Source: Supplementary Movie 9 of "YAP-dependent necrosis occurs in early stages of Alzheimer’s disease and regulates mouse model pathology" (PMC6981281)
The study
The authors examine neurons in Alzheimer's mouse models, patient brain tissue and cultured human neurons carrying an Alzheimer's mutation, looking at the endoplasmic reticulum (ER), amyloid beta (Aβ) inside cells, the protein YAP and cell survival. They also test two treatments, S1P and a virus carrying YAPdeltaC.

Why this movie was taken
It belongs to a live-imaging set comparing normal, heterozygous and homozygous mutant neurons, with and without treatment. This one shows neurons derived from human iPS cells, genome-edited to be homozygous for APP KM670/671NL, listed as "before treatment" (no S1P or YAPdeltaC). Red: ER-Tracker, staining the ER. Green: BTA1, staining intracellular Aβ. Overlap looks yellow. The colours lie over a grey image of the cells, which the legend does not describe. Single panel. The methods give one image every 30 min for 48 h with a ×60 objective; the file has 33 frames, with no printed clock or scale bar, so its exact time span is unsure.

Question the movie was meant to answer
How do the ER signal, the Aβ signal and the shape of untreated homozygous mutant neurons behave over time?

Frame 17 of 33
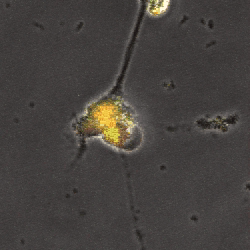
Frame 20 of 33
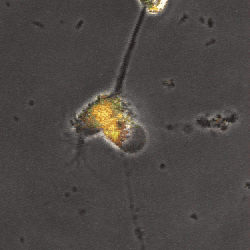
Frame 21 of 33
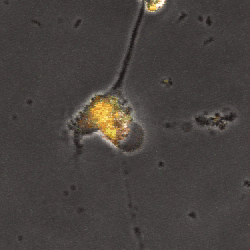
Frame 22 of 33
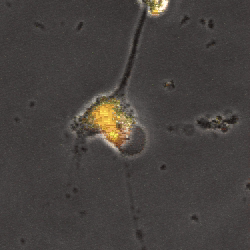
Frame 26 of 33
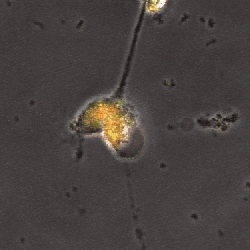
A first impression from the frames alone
A neurite remnant with no visible link to a soma balloons on nearly the same schedule as the soma. Seen: after the side neurite fades and breaks up, a small spot beside its stationary bead becomes a round thin-walled sphere over about frames 18-22, then slows and pales as the soma balloon does. A fragment probably lacks a nucleus and most soma ER, so swelling there suggests a local membrane or ion-balance failure that does not need the soma. Inference: both compartments may share a failed ionic state set before separation, or respond to the same outside change; a purely soma-ER origin of ballooning fits this less easily, though axonal ER could dilate too.

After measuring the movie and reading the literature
A broken neurite's remnant swells into a bubble
In one dying Alzheimer's-mutant neuron, one of its two withered branches left a faint trace on which a small clear bubble swelled, one to three frames behind the larger bubble on the cell body.

What stands against the claim comes first. The balloon is one event: one of two collapsed neurites, in one neuron. In the two other movies where a soma balloons and its fading neurites can be read (3 and 17), no remnant balloons. Movies 8 and 18 are unreadable for this, and the normal control, Movie 7, has no dying neurite. Separation from the soma, ion failure and ER content could not be tested.

The balloon itself is real. The lower of two touching neurons dies; between about frames 11 and 17 its side and lower neurites lose nearly all contrast, while the upper neuron's neurite stays dark. That common collapse is good evidence that the side neurite belongs to the dying cell. In frame 17 a small spot appears between its stationary bead and the granular cluster. Over frames 18-25 it becomes a round, thin-rimmed, paling sphere of 7-8 px radius, then stops. Its fit scores were about four or more times those of a blank site. The same score also picked up the neurite before the sphere formed, so the onset rests on the images.

The soma balloon begins first and is nearly half grown at frame 17. The sphere follows by about one to three frames, depending on the fit, and both are near plateau by 24-26. A second, fainter sphere beyond the cluster from about frame 18-19 could mean distributed swelling or a blebbing cluster.

Averaged frames keep a faint line at part of the old neurite position, but another part is at background, and debris spoiled the broader null. A link is neither shown nor excluded. The sphere has a small red excess in every sampled frame, weaker than most values in the soma balloon; this could be thin ER or colour compression.

The best reading is an ordinary degenerating-neurite spheroid formed as the neuron fails. The cause is inferred. The lower neurite only beads, so a local condition is also needed. The authors' Fig. 6b shows ER-Tracker on a soma balloon rim, and nothing here overturns their ER account.

Fig. 10b uses this cell, with arrows only on the soma balloon and a crop omitting the sphere. No retrieved passage discusses it. The nearest opened paper, PMC7508847, shows axons without cell bodies growing spheroids that enlarge and rupture. What is left as new is the timing relative to a ballooning soma, once. A membrane dye, calcium sensor and luminal ER marker across many dying cells would decide it.

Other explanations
(a) Remnant joined to the soma by a thin tube sharing fluid: about 30%, compatible with the main reading. For: residual line in part of the gap, near-synchrony. Against: line not above background in columns 158-164 late; sphere moves independently.
(b) Dilated axonal ER, as the authors call the soma balloon: about 15-20%. For: ER-Tracker-positive balloon rim in Fig. 6b; small red excess in the sphere in all sampled frames. Against: excess is only 0.4-2.4 grey levels.
(c) Debris, a foreign vesicle, or the granular cluster blebbing: about 20%. For: the second sphere sits on the cluster, the first is beside it; a debris piece arrives around frame 28. Against: the first grows in place from a spot on or just below the neurite line as this cell dies.
(d) Field-wide osmotic or focus change: about 5%. Against: upper neurite, debris, background stable.
(e) Imaging artefact: under 2%; rim persists 16 frames.

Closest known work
PMC7508847 (opened in passages; nearest): mouse sympathetic axons whose cell bodies were removed grow calcium-rich spheroids that enlarge and rupture. Same: neurite pieces without soma swell on their own. Differs: deliberate injury, many axons, no ballooning soma to compare, no Aβ model. Left as new: only the 1-3 frame timing between a remnant's balloon and its soma's balloon, in one cell.
PMC6981281 (source, opened): soma balloon of this cell, remnant not mentioned. PMC5341362 (TRIAD in Huntington's disease) and PMC8534012 (axonal swellings): search results only, not opened.

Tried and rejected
Drift and focus as cause: rejected. Fit ceiling: rejected by wider edge fit. Complete disconnection: not upheld, and a link not proved either (contaminated null). ER/BTA1 in the sphere: only a small red excess, undecided. Sphere on the lower neurite: none, only small beads. Repeat in movies 3 and 17: absent; movies 8 and 18 unreadable; movie 7 not a test.

